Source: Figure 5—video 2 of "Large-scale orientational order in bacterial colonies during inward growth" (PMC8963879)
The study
The authors grow non-motile rod-shaped bacteria on flat surfaces and compare colonies that expand outward with colonies that close in on an empty area, using time-lapse imaging and simulations to study cell orientation and flow.

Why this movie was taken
Colonies were started from a ring (annulus) of cells, made by killing the cells outside the pattern with blue light through a photomask. The movie is a high-magnification view around the critical radius, the authors' term for the distance from the ring's centre where radial velocity is zero. The cells are most likely Bacillus subtilis strain BAK51 (flagellar gene hag mutated, GFP-labelled) on a low-friction polycarbonate filter over LB agar; the caption does not restate strain or surface. Single greyscale panel, probably GFP fluorescence, with individual rods visible. No clock or scale bar is printed; the methods give 5–10 min between images in general. Which side faces the ring's centre is not marked.

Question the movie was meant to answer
How do cells move and how are they arranged around the critical radius as the colony grows?

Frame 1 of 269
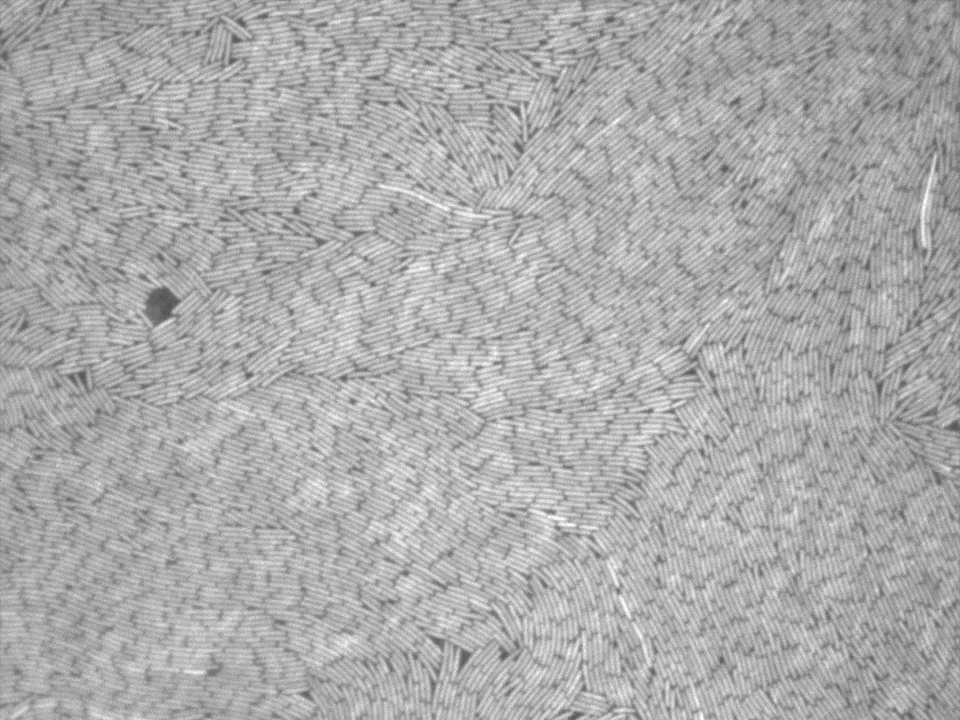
The system is a single layer of rod-shaped bacteria, most likely *Bacillus subtilis* lacking flagellin (*hag*), so its cells cannot swim and move only when growth pushes them. Each rod takes up nutrients through the filter, elongates along its long axis and divides across the middle. Crowded rods line up side by side because that is how they pack, while every elongating cell presses on its neighbours mainly end-on, so growth both orders the layer and stirs it. In a ring-shaped colony, cells on the inner side are carried toward the empty centre and those on the outer side away from it. The movie looks at the zone between, where radial velocity is zero, and asks how cells there move and orient as growth continues.

At the start the layer is already almost confluent, with GFP probably marking the individual rods. The cells form patches of parallel rods, but neighbouring patches point in different directions, so no single orientation spans the field. Where patches meet, the rods splay or abut at steep angles, leaving small triangular gaps typical of orientational defects. One larger gap, several cell widths across, is probably unoccupied surface that growth could fill. A few long, brighter cells may be filaments or unseparated chains. A single frame cannot show flow direction.

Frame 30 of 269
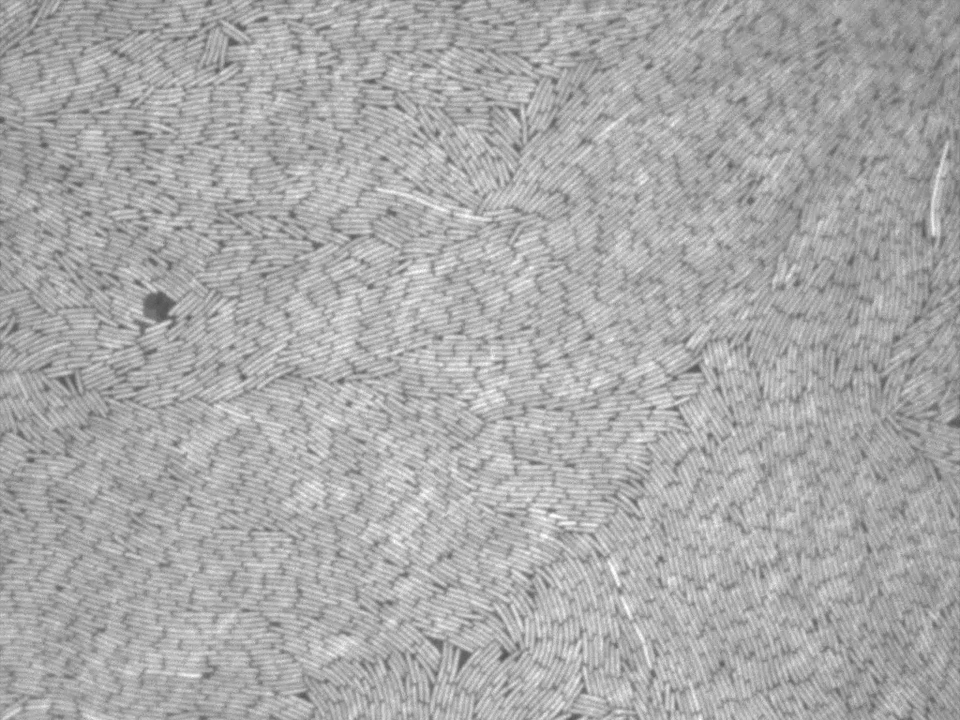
Growth is pushing the cells apart around a middle zone that hardly moves. The long bright cell near one edge has been carried outward by about two cell widths, and partly along its own length, while the large gap and the triangular defect on the opposite side have drifted the other way, the more distant defect farther. Cells between them stay nearly in place. This opposed drift, growing with distance, is what a layer straddling the critical radius should show: each row adds the growth of the rows behind it.

The patches and most of their boundaries persist, so cells are carried largely as blocks, with little reorientation. Rods intrude on the lower corner of the large gap, which loses about a sixth of its area, while small spaces open just below, suggesting local slipping and partial filling.

The layer has gained under 2% in area, far less than one doubling. Each recorded image is held for about 15 frames, so this is only the third image. In the whole-ring movie from the same study, covered area doubles in roughly 3.4 h; at that rate the images here would be about 2 min apart. If they were taken every 5–10 min, these cells grow more slowly.

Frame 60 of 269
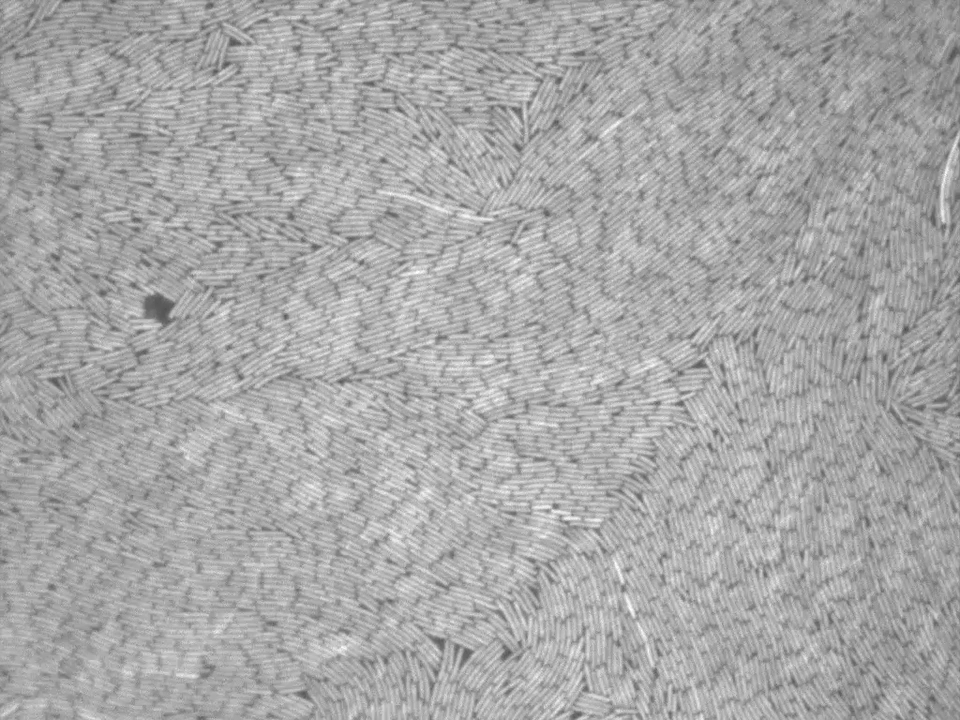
Growth is still spreading the layer apart along the same oblique axis, by about 3% in area since the start. The long bright cell keeps moving outward and lengthwise, as it did before, and the defect where rods fan out beside its patch shifts the same way. Rods there lie nearly parallel to this movement, so their end-on elongation probably drives it. On the opposite side, the triangular defect drifts farther away, while the long cell near the centre barely moves. The stretch is almost all along one axis, with a slight narrowing across it, which probably marks the radial direction of the ring.

The large gap hardly moves and shrinks by only about a further tenth, so filling continues but is slowing. The rods beside it turn: one group becomes steeper and the bright rod below lies flatter, probably because a free edge offers less resistance to rotation than close-packed neighbours.

Elsewhere, patches and their boundaries persist. The crisper rods in the patch near the long bright cell reflect refocusing, not new order.

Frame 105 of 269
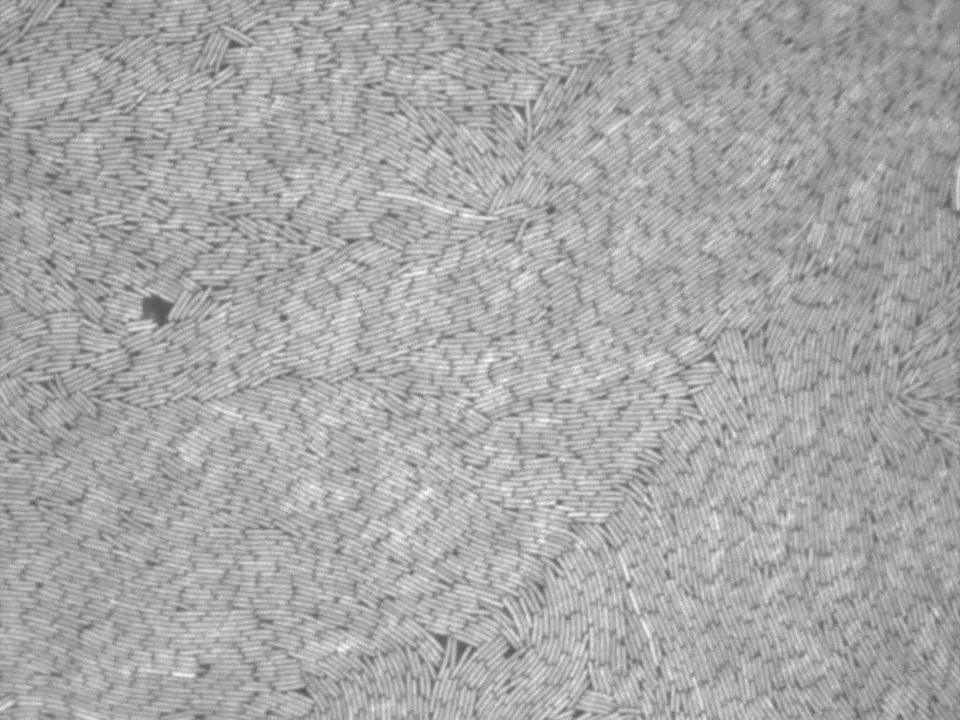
Growth keeps drawing the layer apart, about a quarter more slowly per recorded image than at first. The bright filament-like cell has moved outward and lengthwise until it has almost left the field. The fan-shaped defect near it and the boundary midway across follow by smaller, roughly equal steps, the long cell near the centre holds still, and the large gap creeps the opposite way. Displacement therefore falls to zero and reverses across the field, as expected if every elongating cell adds to the flow around the critical radius.

One small area behaves differently. In the aligned patch beside the large gap, rods within about two cell lengths stop spreading and then draw together slightly, while nearly all of the sheet keeps expanding. Cells there are probably being packed more tightly.

Patches and defects otherwise move with the cells. Where orientations clash, packing adjusts: a clearer triangular space appears above the central long cell. The outer fan looks blurrier because focus has shifted.

The large gap remains open and has almost stopped shrinking. The bright rod below it, earlier flattening, now tilts again, so its rotation is not one-way. Perhaps the surrounding rods brace each other, or something non-fluorescent occupies the space.

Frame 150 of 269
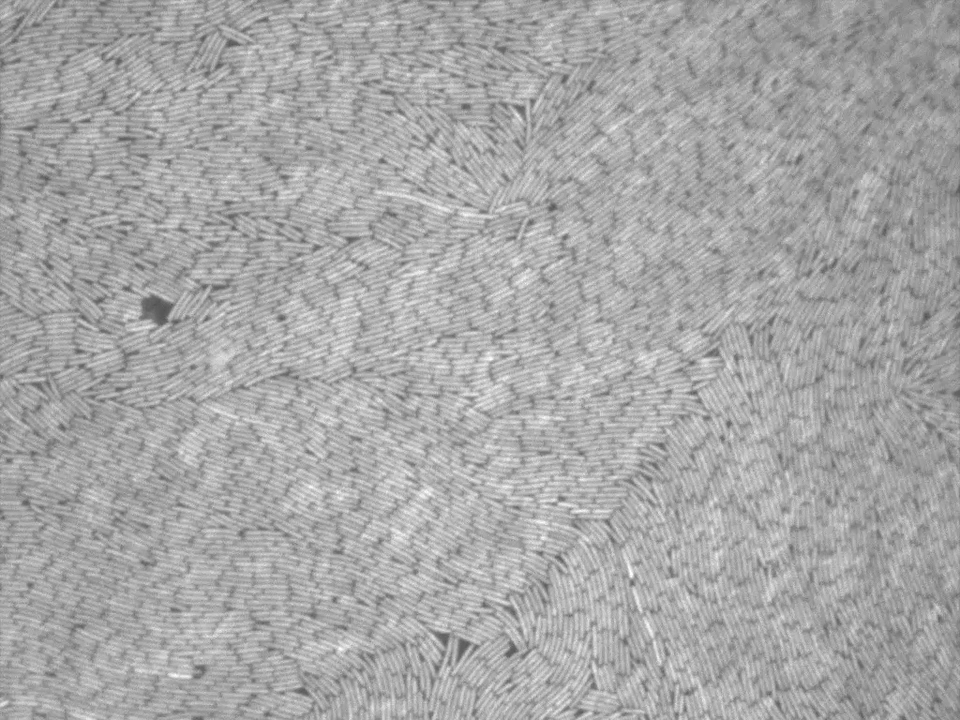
Growth continues to draw the layer apart slowly, and at one spot rods are probably starting to leave the plane. The filament-like cell at the outer edge has been carried out of the field, the fan-shaped defect follows by a small step, and bright rods on the opposite side creep the other way. The large gap now holds its size and position. Patches and defects otherwise persist, so the layer still stretches largely as connected blocks.

The bright line near the lower orientation boundary is a row of four rods, distinct since the first image, now about 10% longer in total. No rod in it has visibly divided. This favours siblings held end to end over a single filament, each elongating by about as much as the sheet has stretched.

In the patch beside the large gap, a diffuse bright spot gradually appears over the rods that had been drawing together. Over the last two image steps, cells within about two cell lengths converge by roughly 1% in area per image, while the rest of the sheet expands by about 0.6%. A cell is probably lifting out of focus there; crowded rods in *E. coli* microcolonies are likewise forced into a second layer (PMC4208374). Debris above the layer could look similar but would not explain the convergence.

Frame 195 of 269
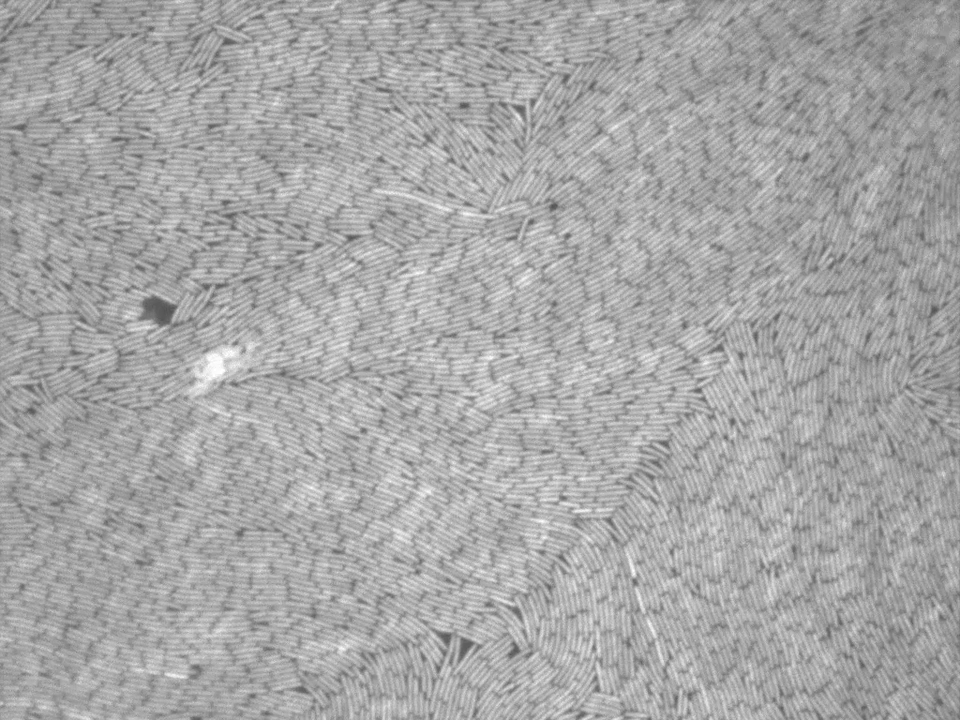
The monolayer is building a second layer at the suspected lifting site, and the base layer is flowing into it. The faint haze brightened slowly at first, then intensified and spread into an irregular patch three to four cell lengths long. It lies roughly along the local rod axis and now reaches the lower patch boundary. The GFP signal is probably stronger because rods are stacked or tilted there, and the rods beneath can no longer be resolved.

Base-layer rods within about two cell lengths now converge on the patch, by about 5% in area per image in the last two steps, while the rest of the sheet still expands by about 0.6%. An in-plane sink under a growing patch makes debris very unlikely. Growth probably compressed this aligned patch until some rods slipped upward, and neighbours then moved into the room they left.

Small spaces appear beside the patch. The large gap a few cell lengths away stops drifting outward, shifts slightly back toward the patch and widens a little, so rods near it are probably being drawn away instead of pressed in.

Elsewhere, the fan-shaped defect keeps drifting outward, the central long cell stays nearly still, and the patches persist. In-plane spreading continues alongside this local escape.

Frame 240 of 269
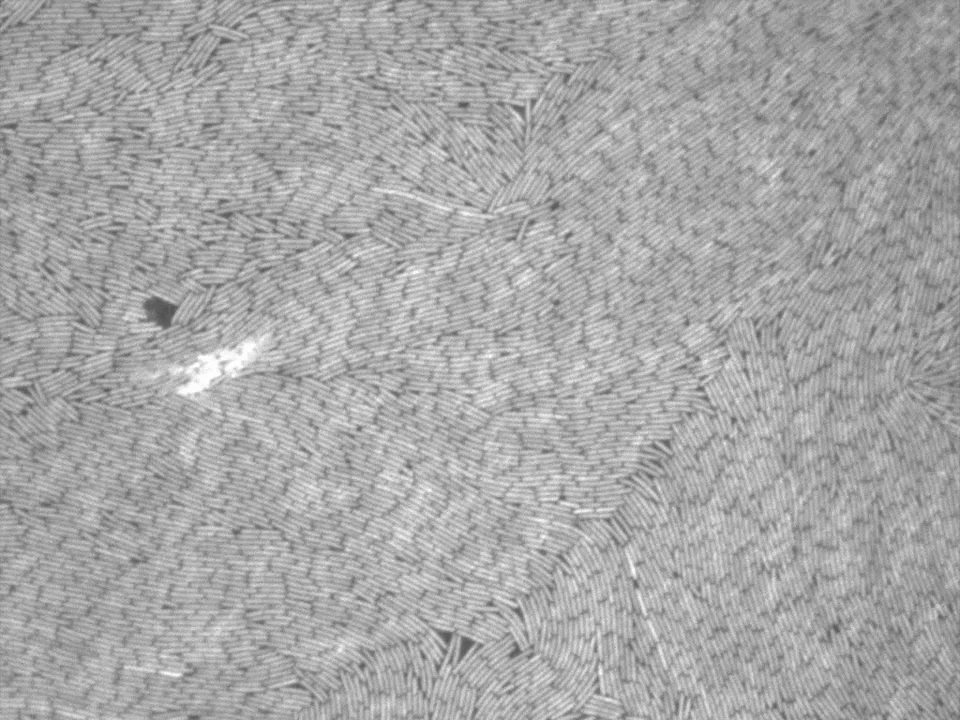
The second layer is enlarging, mainly along the axis of the rods beneath it. Its bright core has grown from about two to about four cell lengths but remains only about five rods wide. Each recorded image adds less length than the one before. Base-layer rods still converge on it, at a rate that falls from about 5% to 2% in area per image. The base area lost to this inflow is about as large as the area the bright patch gains, so rods recruited from below probably supply most of its growth, with elongation of lifted rods adding less. Late in the interval a fainter lobe appeared at one end, resembling the haze that preceded the first lifting, so new rods are probably leaving the plane there. The stacked cells remain too bright and blurred to count.

Farther away the sheet still spreads, more slowly than before: the triangular defect, the fan-shaped defect and a bright rod near the lower edge drift outward slightly, while the central long cell holds position. The large gap stays open and edges inward. Across a zone of several cell lengths around the new layer, net in-plane expansion has almost vanished, so elongation there now ends up in the upward escape. Pressure itself is not measured.

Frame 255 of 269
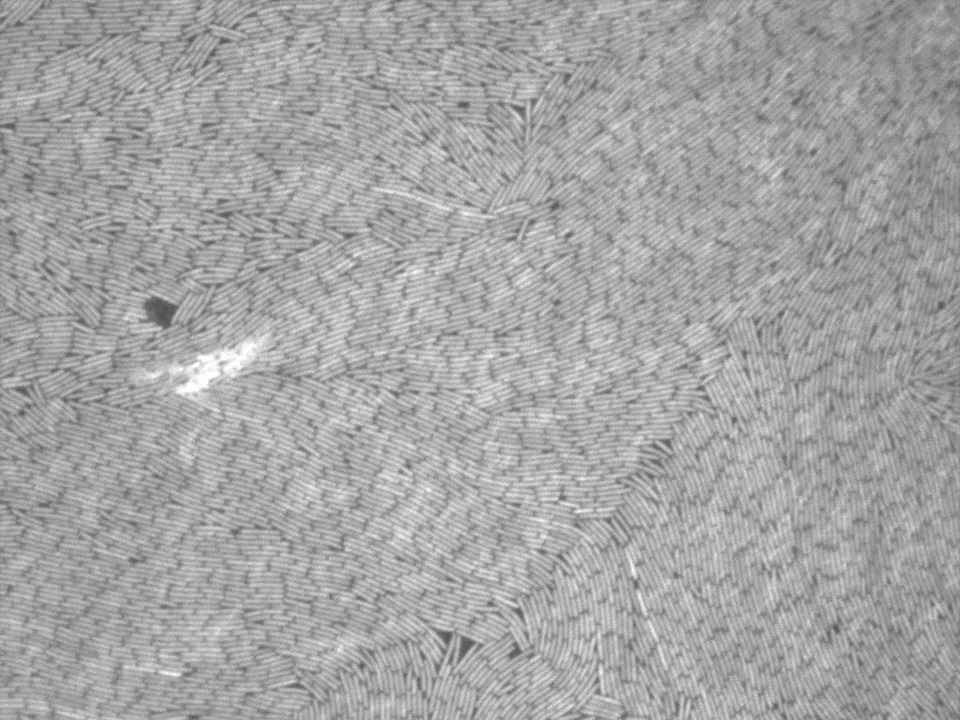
The second layer has nearly stopped lengthening, while rods are probably still being squeezed up at one end. The faint lobe there is brighter and slightly longer along the local rod axis, but the core gains only about 1% in area. As with the first site, haze came before strong GFP signal, which supports reading the lobe as new lifting. Base-layer rods still converge on the patch, though only weakly, at about 0.5% in area for this step.

This is a single image step: the movie holds one image from frame 240 until it changes at 255, so the abrupt look is not biological. The slowing is better supported, because the patch's gains had already been falling over successive images. The sheet as a whole also expands least in this step, by about 0.3%, so either growth is fading or this interval was shorter.

At the lower patch boundary, a row of bright rods lies along the neighbouring patch, as it has since the first image. Only faint haze at the tip of the core overlaps that boundary, so lifting has not clearly crossed it.

The large gap, the patches and the defects shift by no more than a small fraction of a cell length, so crowding is still relieved upward only locally.

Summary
The rods elongate and push, so growth supplies both the motion and the packing. At frame 1 they form a nearly confluent monolayer of aligned patches, with defects where orientations clash. Growth then stretches this sheet: the fan-shaped defect and the long bright cell are carried one way, the triangular defect the other, while the central long cell hardly moves. By frame 150 the stretch is about 8%, nearly all along one axis, and by the end it is about 11%, far short of one doubling, so most patches and boundaries persist. Expansion slows from about 0.8% in area per recorded image to 0.3–0.5%. From about frame 75, rods in an aligned patch beside the open gap draw together. Haze is clear there by 150 and a bright second layer by 195. Base-layer rods then converge on it, enough to account for most of its growth, and its lengthening almost stops by 255. Compression probably squeezed rods upward, although no stress was measured. The movie holds 18 recorded images, about 15 frames each, and prints no clock, so absolute rates are unknown.

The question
Partly answered. Frames 1, 60 and 150 show cells drifting apart on either side of a nearly still zone, as expected if growth drives opposite radial flows around the critical radius. The stretch axis probably marks the radial direction, but drift on one side is tilted to the still zone, so flow is not purely radial. Cells lie in locally ordered patches with no single direction across the field: rods on one side lie mostly along the stretch axis, those on the other mostly across it, with intermediate alignment between. This changes little by frame 255. Frames 195 and 255 add that some rods leave the plane. Because the ring's centre is unmarked, placing the critical radius or testing radial order needs tracking across whole rings.

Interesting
1. The second layer starts near a patch boundary, several cell lengths from the still zone, where rods were moving at ordinary speed for this field. Local convergence came before the bright signal. Local crowding is therefore a better clue than low speed, though this is one event here. In the whole-ring movie from this study, many brighter patches, probably second layers, arise well inside the ring, mostly near its middle. In *E. coli* microcolonies, layering starts near the centre (PMC4208374), and in gliding *Myxococcus xanthus*, cell inflow drives new layers (PMC11754464). Confocal stacks of many rings could map lifting sites against convergence, orientation and defects.

2. The large gap loses about a quarter of its area by frame 135, then stays open and widens slightly once rods nearby are drawn into the second layer. It shifts by only a cell width or two, while the triangular defect drifts almost two cell lengths. Rods may brace one another around it, or a dead cell or surface flaw may fill or pin it. Small gaps also persist inside the confluent sheet of the whole-ring movie. The persistence is clear, the explanation a guess. Brightfield imaging and a dead-cell stain would separate these.

3. A few long cells are brighter, and one line is four rods end to end. They lengthen by about 10% by frame 150 without a visible division. They may be an unseparated sibling chain with higher GFP; in *B. subtilis*, sigma D drives the autolysins that let chained cells separate (PMC13277317). I am moderately confident about the chain, less about GFP level, because focus matters. A membrane dye would show septa, and a second constitutive reporter would test expression.

